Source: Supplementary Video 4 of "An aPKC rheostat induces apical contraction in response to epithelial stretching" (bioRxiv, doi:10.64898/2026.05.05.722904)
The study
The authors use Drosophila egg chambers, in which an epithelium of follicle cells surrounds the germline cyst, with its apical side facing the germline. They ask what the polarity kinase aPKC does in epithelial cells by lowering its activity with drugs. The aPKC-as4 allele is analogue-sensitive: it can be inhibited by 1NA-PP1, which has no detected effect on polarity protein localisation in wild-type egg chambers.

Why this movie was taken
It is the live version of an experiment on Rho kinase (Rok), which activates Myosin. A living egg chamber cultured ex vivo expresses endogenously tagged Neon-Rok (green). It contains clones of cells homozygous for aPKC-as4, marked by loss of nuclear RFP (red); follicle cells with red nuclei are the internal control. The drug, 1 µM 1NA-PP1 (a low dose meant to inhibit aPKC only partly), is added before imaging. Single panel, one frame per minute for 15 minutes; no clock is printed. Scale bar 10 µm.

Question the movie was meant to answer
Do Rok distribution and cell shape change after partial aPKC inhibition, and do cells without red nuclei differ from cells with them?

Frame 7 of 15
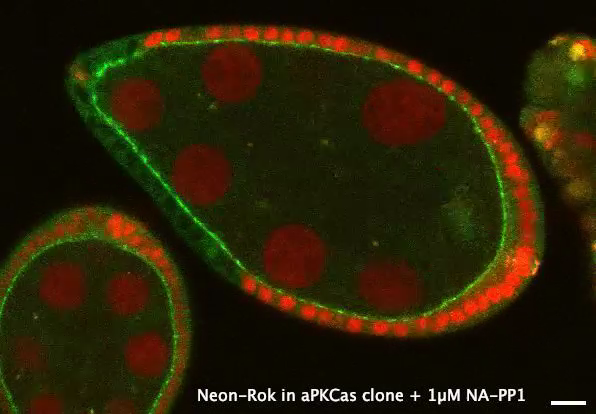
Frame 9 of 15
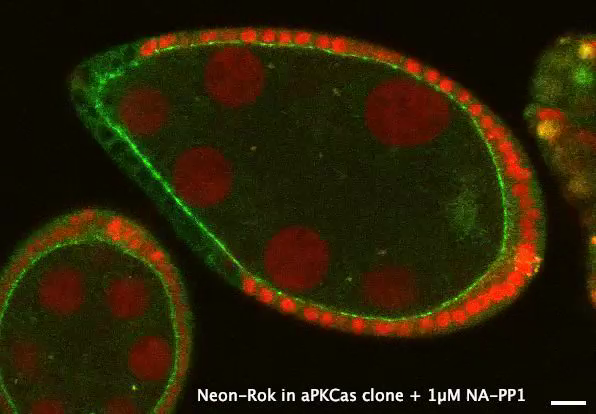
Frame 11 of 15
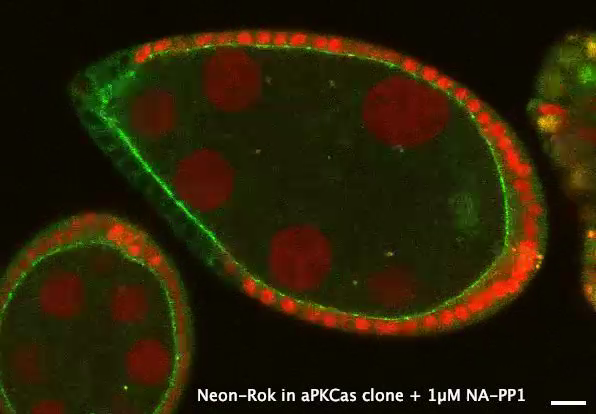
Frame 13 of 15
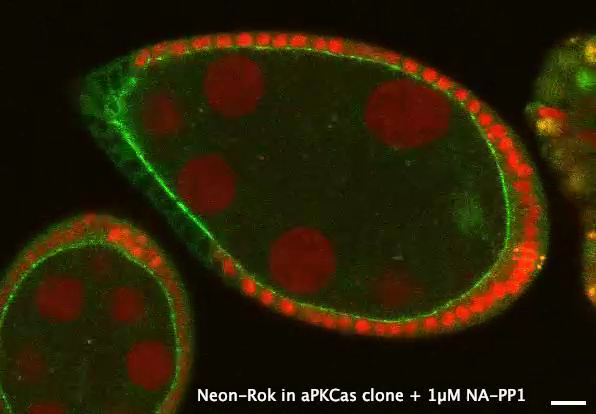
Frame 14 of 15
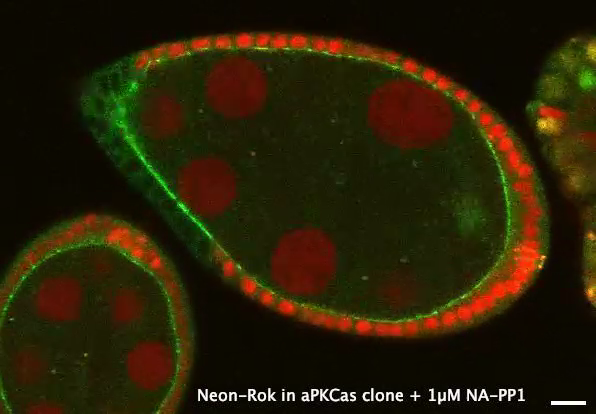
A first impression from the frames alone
One clone gives two mechanical outcomes: the tip buckles while the flank is drawn into a straight, taut-looking line. Frames show the apical Rok line at the tip kinking, breaking into clumps and moving toward the germline. The flank line of the same genotype becomes brighter, shorter and straighter, without folding. Rok enrichment alone therefore does not predict where the sheet folds. Inference: the high curvature of the tip, a free or weakly supported end, softer germline, or a different cell fate (polar/border/stalk precursors) lets tension turn into folding, while the flank behaves like a cable anchored at the tip and at the clone border. A flank that straightens as it shortens fits tension better than passive crowding.

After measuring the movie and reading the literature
Contracting clone crumples at tip, not flank
In one fly egg chamber with partly inhibited aPKC, mutant cells at the pointed end thicken and their inner surface kinks inwards while mutant cells along the side stay smooth in the one plane imaged; but the side was already straight at the start, and most of its apparent shortening looks like a shift of the image plane, so it is not shown to be pulled taut.

No test of cause was possible: the movie is one plane of one clone, without z-stack, recoil or fate marker. The available repeat test was mostly negative: of five other movies, one shows the contrast (S2, by eye), one is mixed (S5) and three do not (S1, S3, S6). A still of a similar clone, Fig. 4D, is smooth close to the anterior end.

The first reader saw one clone behave in two ways: a buckling tip and a flank drawn into a short, taut line. The first half largely holds in this plane; the second mostly does not.

At the tip, the apical Rok line is a smooth arc for five frames, then kinks inwards and becomes clumpy. Its distance from the outer surface grows from about 8 to 12-13 µm. Focus is a real worry: most of that rise comes late, while the nurse-cell nucleus behind the tip shrinks from 2446 to 570 px and the red tip cell fades. But the kink begins before the red cell is lost, and the last frame jumps to a plane where the nucleus is back to 1598 px, close to frame 7, with a deeper kink than in frame 7. Focus alone probably does not explain the kink; only a stack would settle it.

On the flank, Rok brightens relative to control and cells grow taller, 5.4 to 7.4 µm, without a visible fold. The line was already straight to about half a micron over 29 µm in frame 1. It is slightly straighter around frames 7-8, then bends the other way; a longer segment is straighter only in the shifted last frame. Its shortening at the lower border is largely apparent: the original border nucleus stays at x = 267-268 px while new red nuclei fade into view in front of it. That looks like non-mutant cells entering the plane. The upper row of red cells does shift tipwards by 4-6 µm, through contraction or rotation.

The best reading is ordinary apical contraction with a position-dependent outcome, exaggerated by tilt. Curvature is a plausible cause, known from the fly neck, but the follicle poles are also more contractile, and Rho activation can fold embryo tissue anywhere. Shape and fate cannot be separated here. The paper reports Rok enrichment and constriction; no tip-versus-flank comparison was found in the passages and figures read. A taut cable is not demonstrated, and tip Rok was not compared with flank Rok.

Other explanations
1. Oblique section through a smooth tip surface (about 30% as the whole explanation). FOR: the tip nucleus loses three quarters of its area and the red tip cell vanishes as the band broadens; most depth gain falls in f10-14. AGAINST: the kink starts while the red tip cell is still visible (f6-7), and is deeper in f15 when both tip landmarks return to f7-like values. That match rests on two landmarks; the lower end is not restored.

2. Cell fate or prior contractility at the pole (about 15%, may act with curvature). FOR: apical pulsing and constriction are graded from the poles by JAK-STAT, and Rok and Myosin are needed there (PMC5805408). AGAINST: nothing specific; no fate marker, and tip shape and fate vary together, so this is untested.

3. Flank as a taut cable, the first reader's view (about 10%). FOR: brighter line, sharp end at the border in f13-15, somewhat straighter in f7-8, and the longer segment straighter in f15. AGAINST: already straight in f1, bends the other way by f14, original lower border nucleus does not move.

4. Passive crowding or a step made by the moving upper border (about 10%, compatible with the main reading). FOR: the inward step lies between the tip and the upper clone border. AGAINST: not separable from active contraction in one plane.

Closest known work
Nearest opened: PMC9898526 (passages). In fly neck folding, curvature converts in-plane tension into an inward force; deepening speed is proportional to tension times curvature, and coverslip-flattened regions fold more slowly. Same: a contractile sheet folds where curved. Differs: tissue, driver, and a direct test of curvature. Left as new here: only a one-chamber suggestion of the same pattern in follicle cells after aPKC inhibition.
PMC5805408 (opened, passages): a JAK-STAT gradient from follicle poles sets apical pulsing and constriction. Same organ, pole versus side; no aPKC inhibition or fold.
PMC8282337 (opened, passages): Yurt drives apical constriction, opposed by aPKC, in follicle cells. Same pathway; no positional comparison in the passages read.
PMC6006163 (opened, passages): optogenetic Rho activation suffices to fold fly embryo tissue at any position. This speaks against position being generally decisive.
PMC9474505 (abstract only): OptoShroom3 apical constriction in mammalian sheets.
Osswald et al. 2022 (paper's ref. 28, aPKC inhibition and tissue rupture in this epithelium) was not found in two searches and was not read; it could already describe tip behaviour.

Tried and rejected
A minimal-cost trace of the apical line was used only for the flank; it jumped to the outer surface at the tip in f7, 8, 13 and 14. A flank segment starting near the tip gave false bending in f13-14 as the tip vertex entered it, so fixed lower segments were used. Silhouette values jump at f9 because the mask had included neighbouring tissue, so they were not used. Automatic widths and heights in S2 and S3 hit search limits and were dropped; those movies were judged by eye. In S5 endpoints were placed by hand, and the last frames' traces partly leave the line, so its late roughness values are weak. No duplicated frames; no saturation on the traced flank line. Rok at the tip was not compared with Rok on the flank cell by cell, so 'Rok level does not predict folding' is untested.

